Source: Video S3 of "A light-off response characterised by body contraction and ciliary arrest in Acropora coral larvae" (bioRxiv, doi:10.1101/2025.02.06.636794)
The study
The authors test how swimming planula larvae of the reef-building coral Acropora millepora, which have no eyes, behave when white light is switched on and off. They use free-swimming and tethered larvae, 5 to 7 days after fertilisation.

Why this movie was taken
It is an example of particle image velocimetry, used as an indirect measure of the beating of the swimming cilia. One larva is held by a suction micropipette in seawater with 1 µm beads, after at least 5 min in the light. The larva is masked in black; the black bar reaching the right edge is probably the pipette (not labelled). Arrows show the direction of water flow and colour its speed, from dark blue (0) to yellow (0.7 mm/s). A label gives the white stimulus light as ON or OFF; it goes off about 5 s into the movie, and dim red imaging light stays on throughout. Single panel; the clock runs from 00:00 to 00:19 (min:s). Scale bar 500 µm.

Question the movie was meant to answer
What do the water flow around the larva and the larva's outline look like before and after the white light is switched off, and if anything differs, when and where?

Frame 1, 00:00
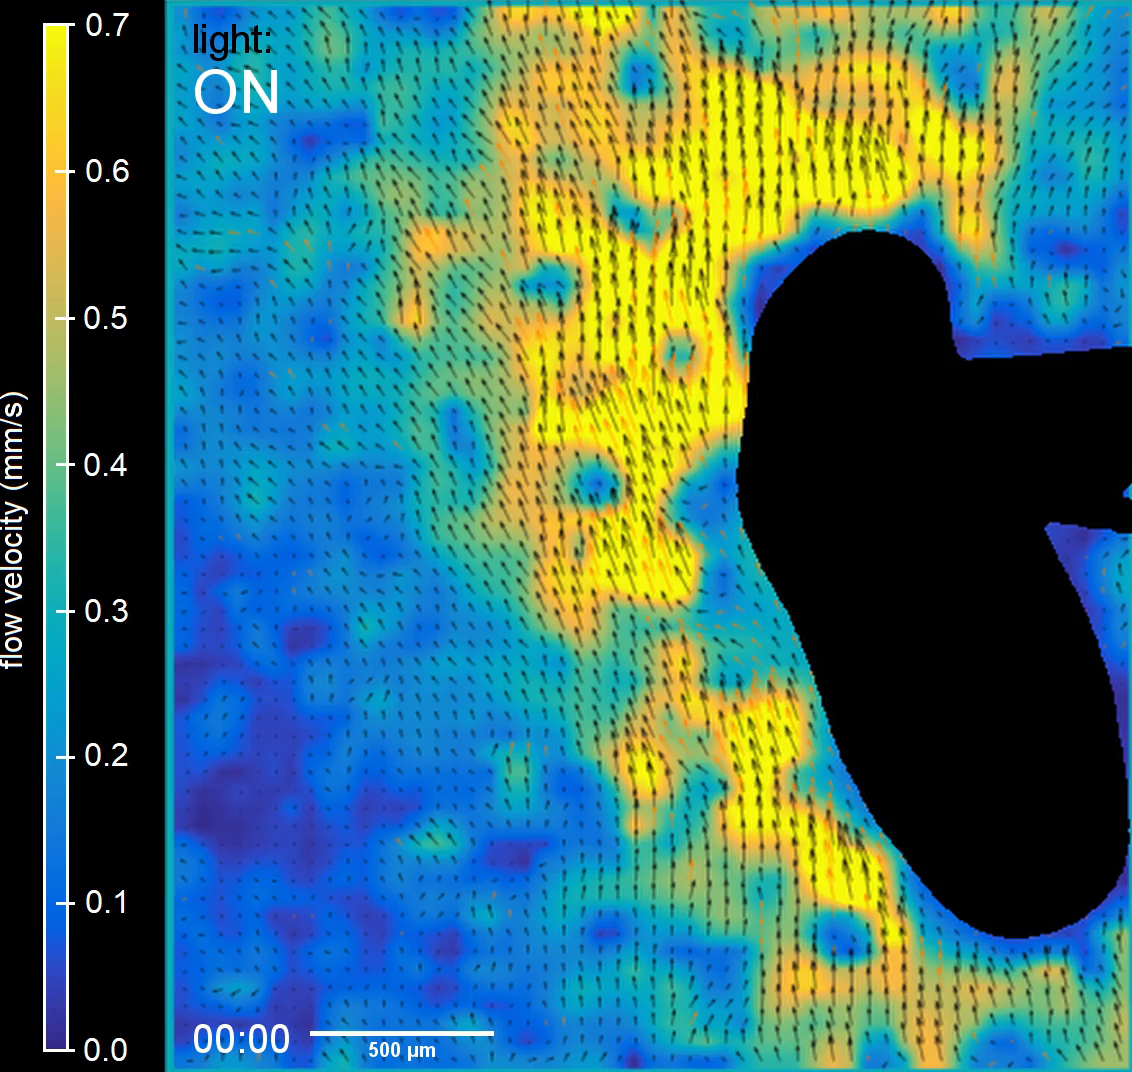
The planula is a ciliated, free-swimming coral larva. Its outer epithelium bears a dense coat of motile cilia over an inner gastrodermis, with a nerve net and, in other cnidarian planulae, contractile epithelial cells that can change body shape. A free larva swims with its aboral end leading as its cilia drive water toward the oral end. Held by the pipette, this larva cannot swim, so its ciliary thrust moves the surrounding water instead. At this scale viscosity damps flow within a fraction of a second, so bead speed should follow ciliary activity closely, although it cannot separate beat frequency from stroke direction or coordination. The experiment asks whether an eyeless larva changes this drive, or its shape, when light is lost.

In the light, the cilia are pumping strongly: water is drawn in past the lower end, runs along the free flank and leaves beyond the upper end, exceeding about 0.7 mm/s in places and falling to 0.1–0.2 mm/s far from the body. This direction suggests that the lower end is aboral, though no marker confirms it. The body is elongated, with a gently bent flank. Slow patches within the stream and at the mask edge are probably tracking gaps, not idle cilia.

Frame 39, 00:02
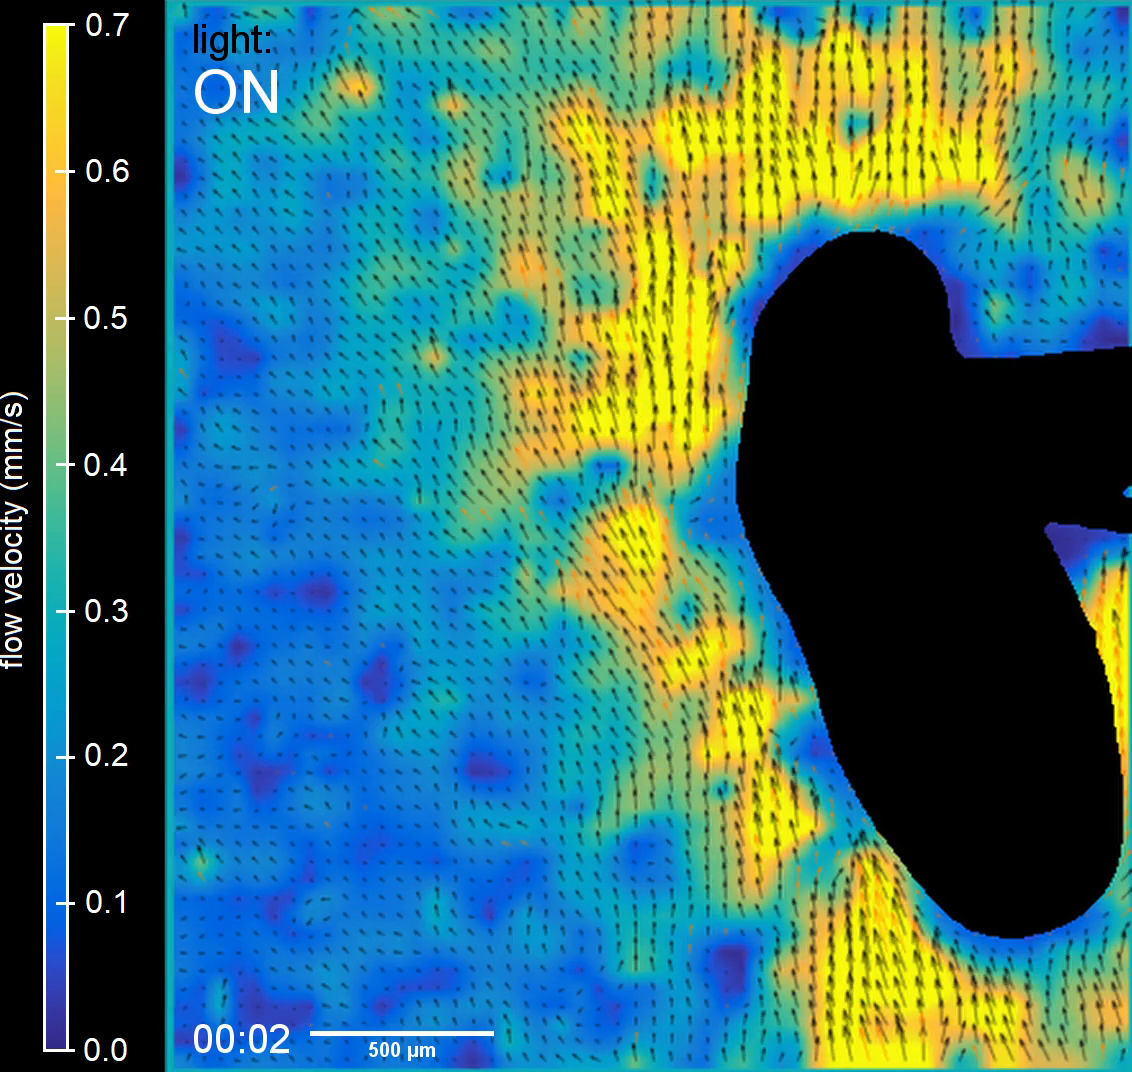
The planula keeps pumping in the light, and this stretch serves as the baseline for the light-off test. Water still enters past the presumed aboral end, runs along the free flank and leaves beyond the opposite end, with much of the stream near or above 0.7 mm/s. The fast patches break up and re-form between neighbouring frames, so the narrower stream beside the upper flank now, and the faster inflow below the lower end, are not clear evidence of altered beating.

On the pipette side, a thin strip along the lower flank now also shows fast flow in the same direction, after briefer patches there earlier. Cilia on that side are therefore probably driving water too, as expected of a coat covering the whole body; the strip is cut by the edge of the view, so its appearance need not mean they just started.

The larva's length and bend are essentially unchanged, giving no sign of contraction.

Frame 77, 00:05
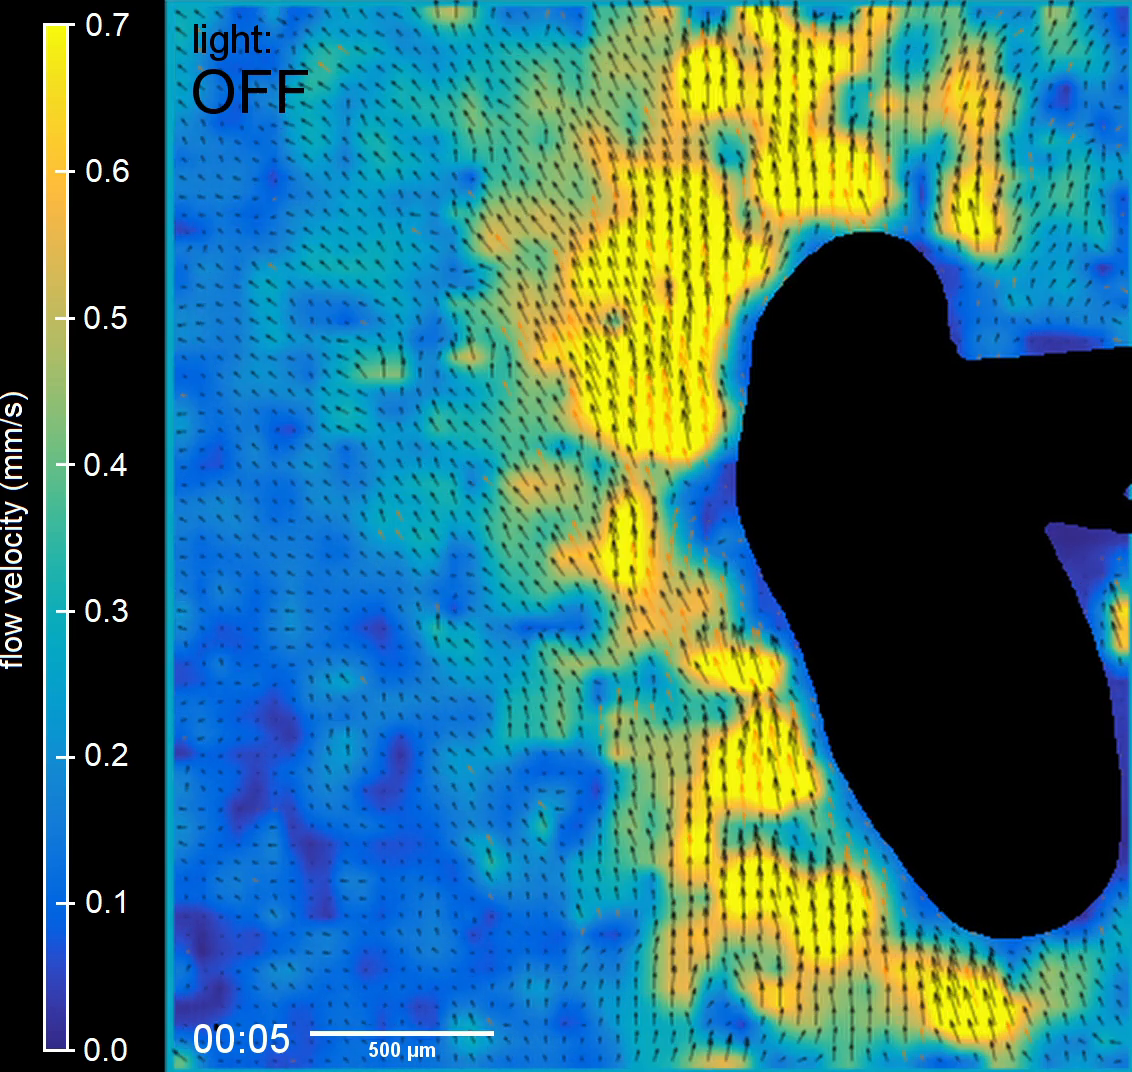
The white light has just gone off, and the planula's cilia are still driving water much as they did in the light. The stream still runs from the presumed aboral end along the free flank and out past the other end, with large areas near or above 0.7 mm/s. Its breaks and fast patches differ no more than those between neighbouring moments in the light, and the strip on the pipette side keeps coming and going.

The light was still on under about half a second ago, so this frame rules out only an almost instant collapse of ciliary drive. Any response would need time for photoreceptor molecules, probably opsins in epithelial or sensory cells, to register the loss of light and for a signal to reach the cilia. Water already in motion could also briefly hide a very early slowing.

The body keeps its length and bend, so no contraction accompanies the switch so far.

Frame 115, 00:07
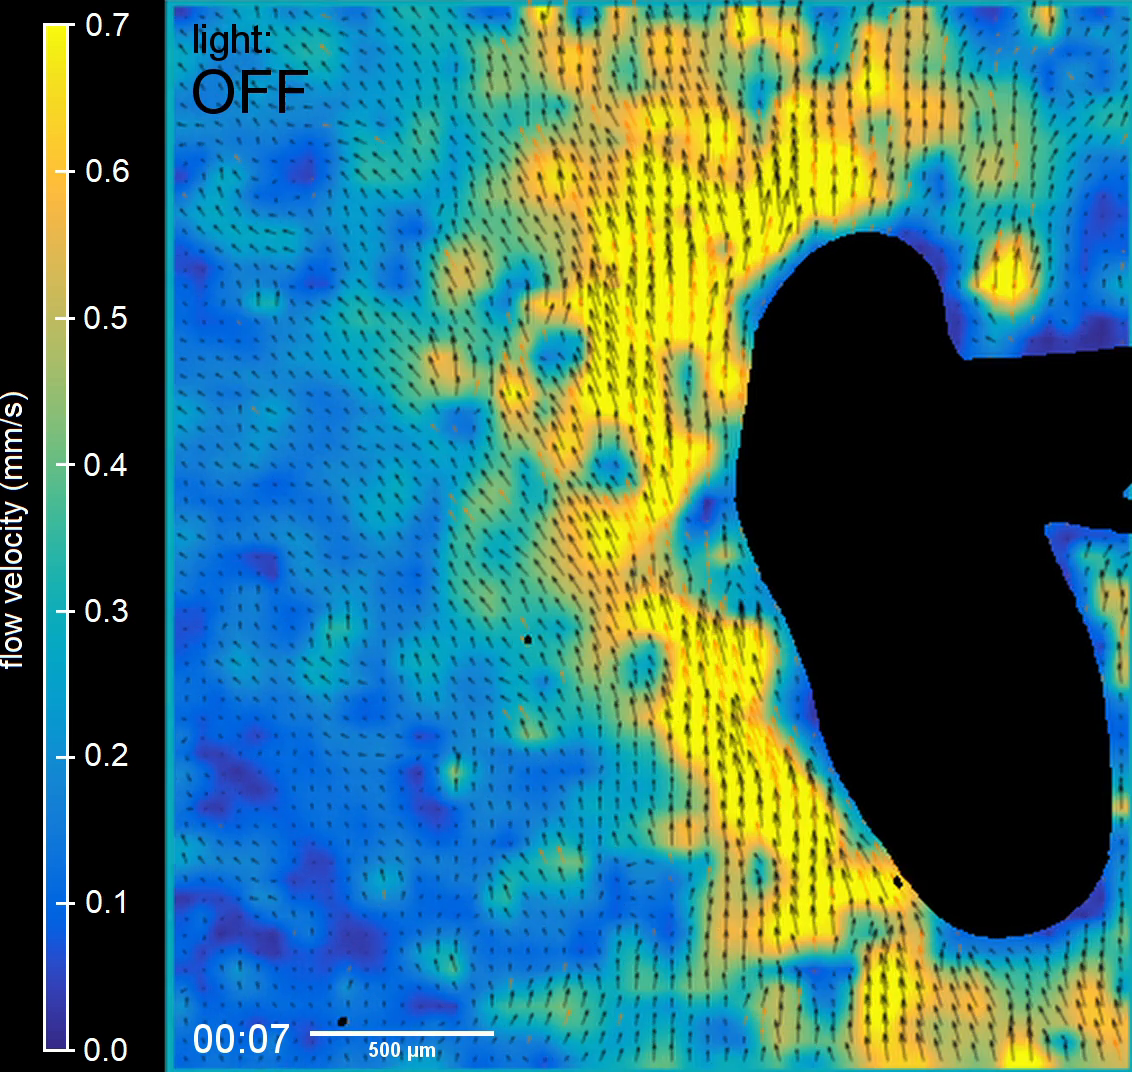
About two and a half seconds into darkness, the planula's cilia are still pumping at their light-phase strength. Water still runs from the presumed aboral end along the free flank and out past the opposite end, with typical speeds near 0.6 mm/s beside the flank and large areas at or above 0.7. The stream's thinning and filling over this interval, including a brief gap beside the lower flank at around 00:06, are no larger than its fluctuations in the light. The scale stops at 0.7 mm/s, so a slight slowing of the fastest water would not show, but the slower outer stream has not fallen either. Residual motion cannot explain flow this fast, because viscosity would have damped it by now; the cilia must still be driving it. If losing light does inhibit them, the signalling from photoreceptor to cilia probably takes longer than two and a half seconds, or has not yet reached an effective level.

The larva's free lower end has shifted by roughly 30 µm toward the free flank, with no shortening. A drift of about half that size already occurred in the first seconds of light, so this shift is not yet clear evidence of a response; it could be the start of a bend by contractile epithelial cells, or just a small pivot on the pipette.

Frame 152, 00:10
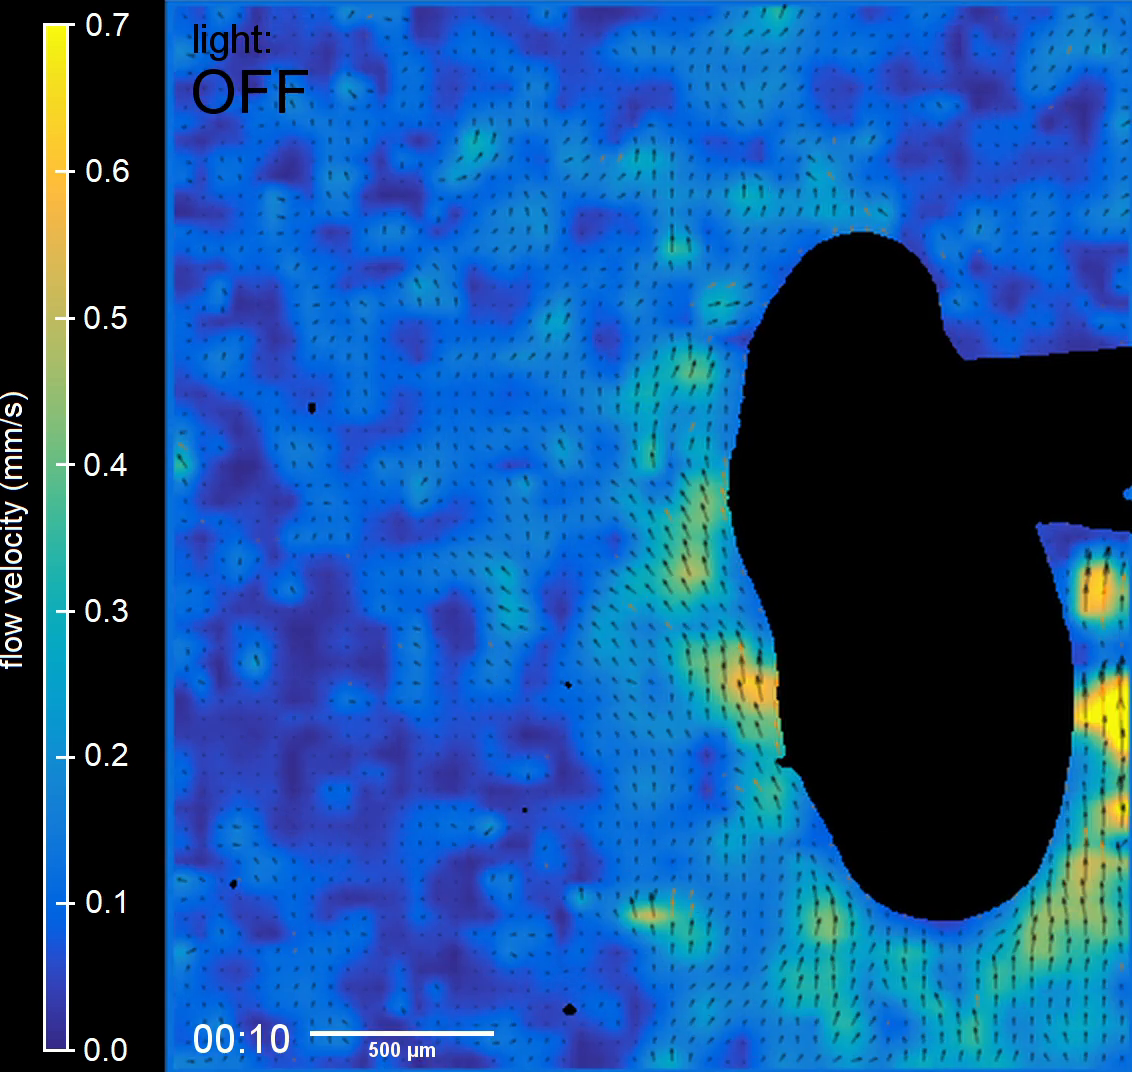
The planula's cilia have sharply reduced their drive along the free flank, starting about 3 s into darkness. Outflow beyond the upper end began to fade just before 00:08, the stream narrowed toward the body, and the flow beside the flank had halved by about 00:09.7; by 00:10 most of it is 0.1-0.4 mm/s, with one patch near 0.6 beside the lower flank. Outflow beyond the upper end has nearly vanished, but the remaining flow keeps its direction, so the beat has not reversed. A lower beat frequency, intermittent arrest or lost coordination could each explain this.

The slowing is uneven: cilia on the pipette side still drive water near 0.7 mm/s in places, although the body's movement has also exposed more of that strip.

The outline starts to change at almost the same time. From about 00:08 the presumed aboral end swings roughly 160 µm toward the slowed flank while the upper body moves far less, so this is mainly a bend. From about 00:08.5 the body also begins to shorten, by some 50 µm so far. Shortening is best explained by contractile epithelial cells; the swing could come from stronger contraction on the free side, or partly from pipette-side cilia whose thrust is no longer balanced. The similar start of slowing and contraction suggests that one light-loss signal reaches both effectors after a shared delay. In a free larva, such asymmetry could slow and turn it.

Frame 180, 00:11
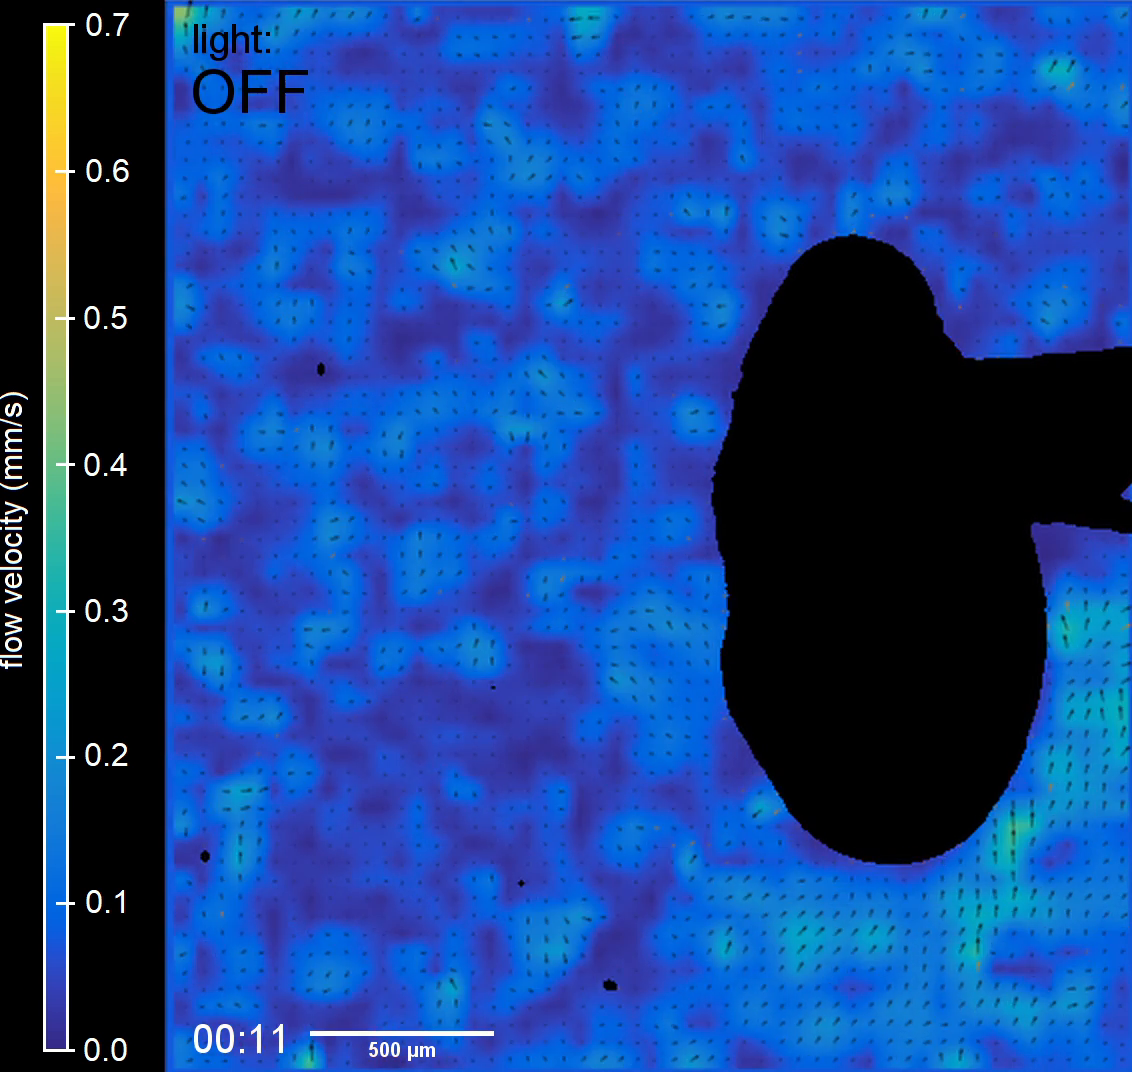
About six and a half seconds into darkness, the planula's cilia have almost stopped producing a coherent current. The free-flank stream collapsed first, soon after 00:10, and now shows only weak, disordered motion, mostly below 0.2 mm/s and no stronger than in distant water. The pipette side followed, falling from near 0.7 to about 0.2-0.3 mm/s but keeping its direction. The earlier asymmetry was therefore partly a delay: both sides respond, perhaps because the signal spreads unevenly or their cilia differ in sensitivity. Weak residual flow cannot show whether individual cilia have stopped.

The body's contraction has accelerated. The presumed aboral end has drawn back by roughly 150 µm, three times as far as in the previous interval and fastest soon after 00:10 at about 0.1 mm/s, and swung a similar distance toward the free flank, while the opposite end stayed put. The lower body broadened by nearly a tenth, as expected when a body of roughly constant volume shortens. Longitudinally contractile epithelial cells probably drive it. Water following the retreating tip may add a little to the remaining inflow.

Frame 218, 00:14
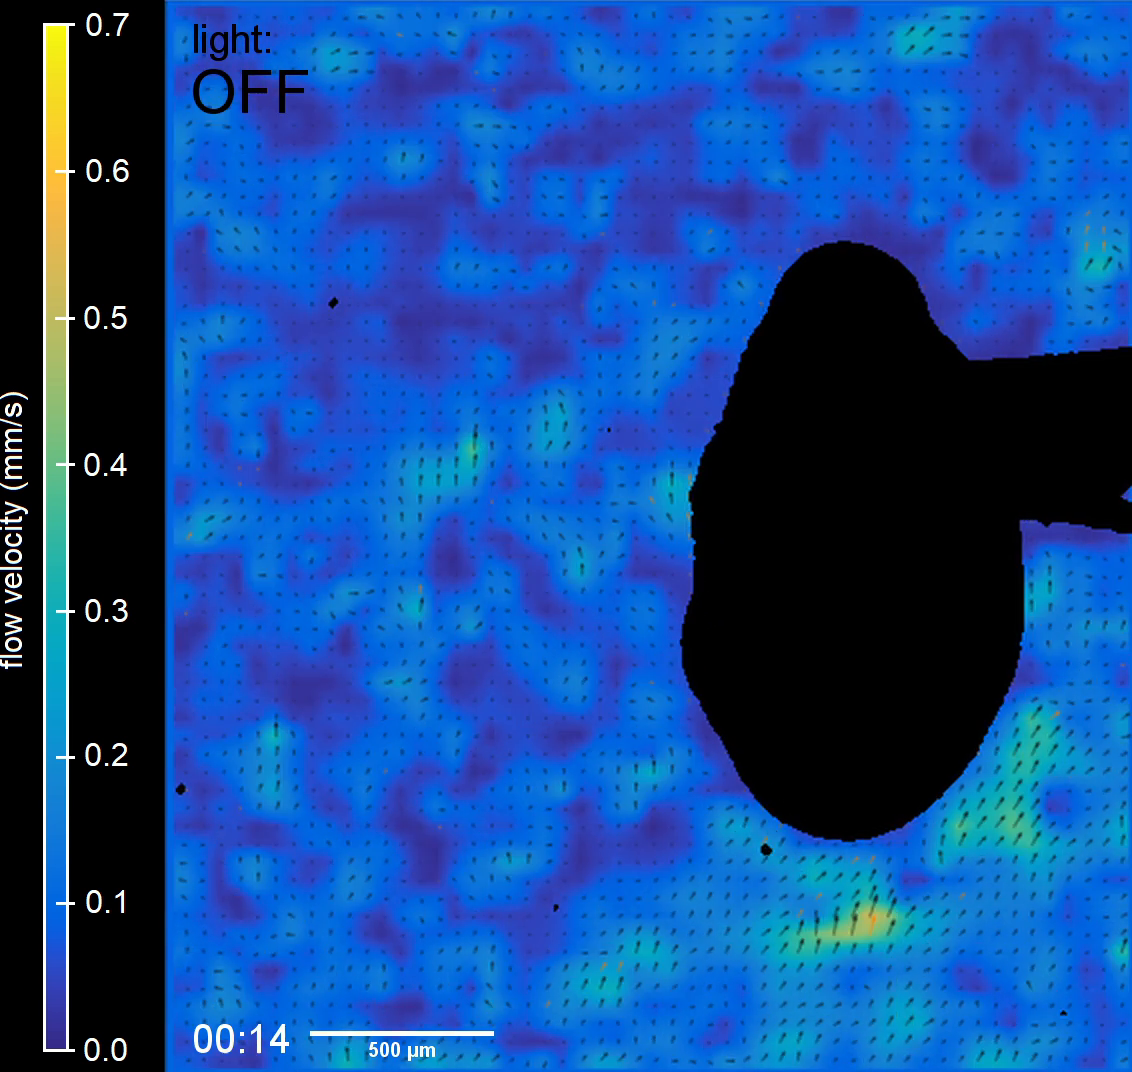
About nine and a half seconds into darkness, the planula's pipette-side cilia have passed through a low point and are beginning to drive water again, while the free flank still has no sustained stream. Pipette-side flow sank until about 00:13, to typical speeds near 0.1 mm/s and barely above the disordered motion in distant water. It then rose to 0.3-0.4 mm/s late in the interval, with a brief patch near 0.5 below the tip, as water approaching the tip turned toward the pipette side. Free-flank flow stays patchy, mostly below 0.2 mm/s. A particle drawn toward the tip speeds up from about 0.1 to 0.3 mm/s, though nearing active cilia would itself accelerate it. The tip retreats at only about 0.03 mm/s, too slowly to cause this inflow, so some cilia must still be beating. The inhibition is therefore deep on both sides but regionally uneven in strength or duration, beyond the earlier delay.

Contraction continues more slowly: the body shortens by about 80 µm and its lower part broadens slightly, while the tip swings steadily about 120 µm toward the free flank. The swing kept its pace while pipette-side flow sank and rose again, so unbalanced ciliary thrust is unlikely to be its main cause. Sustained, unequal shortening of contractile epithelial cells would probably produce it.

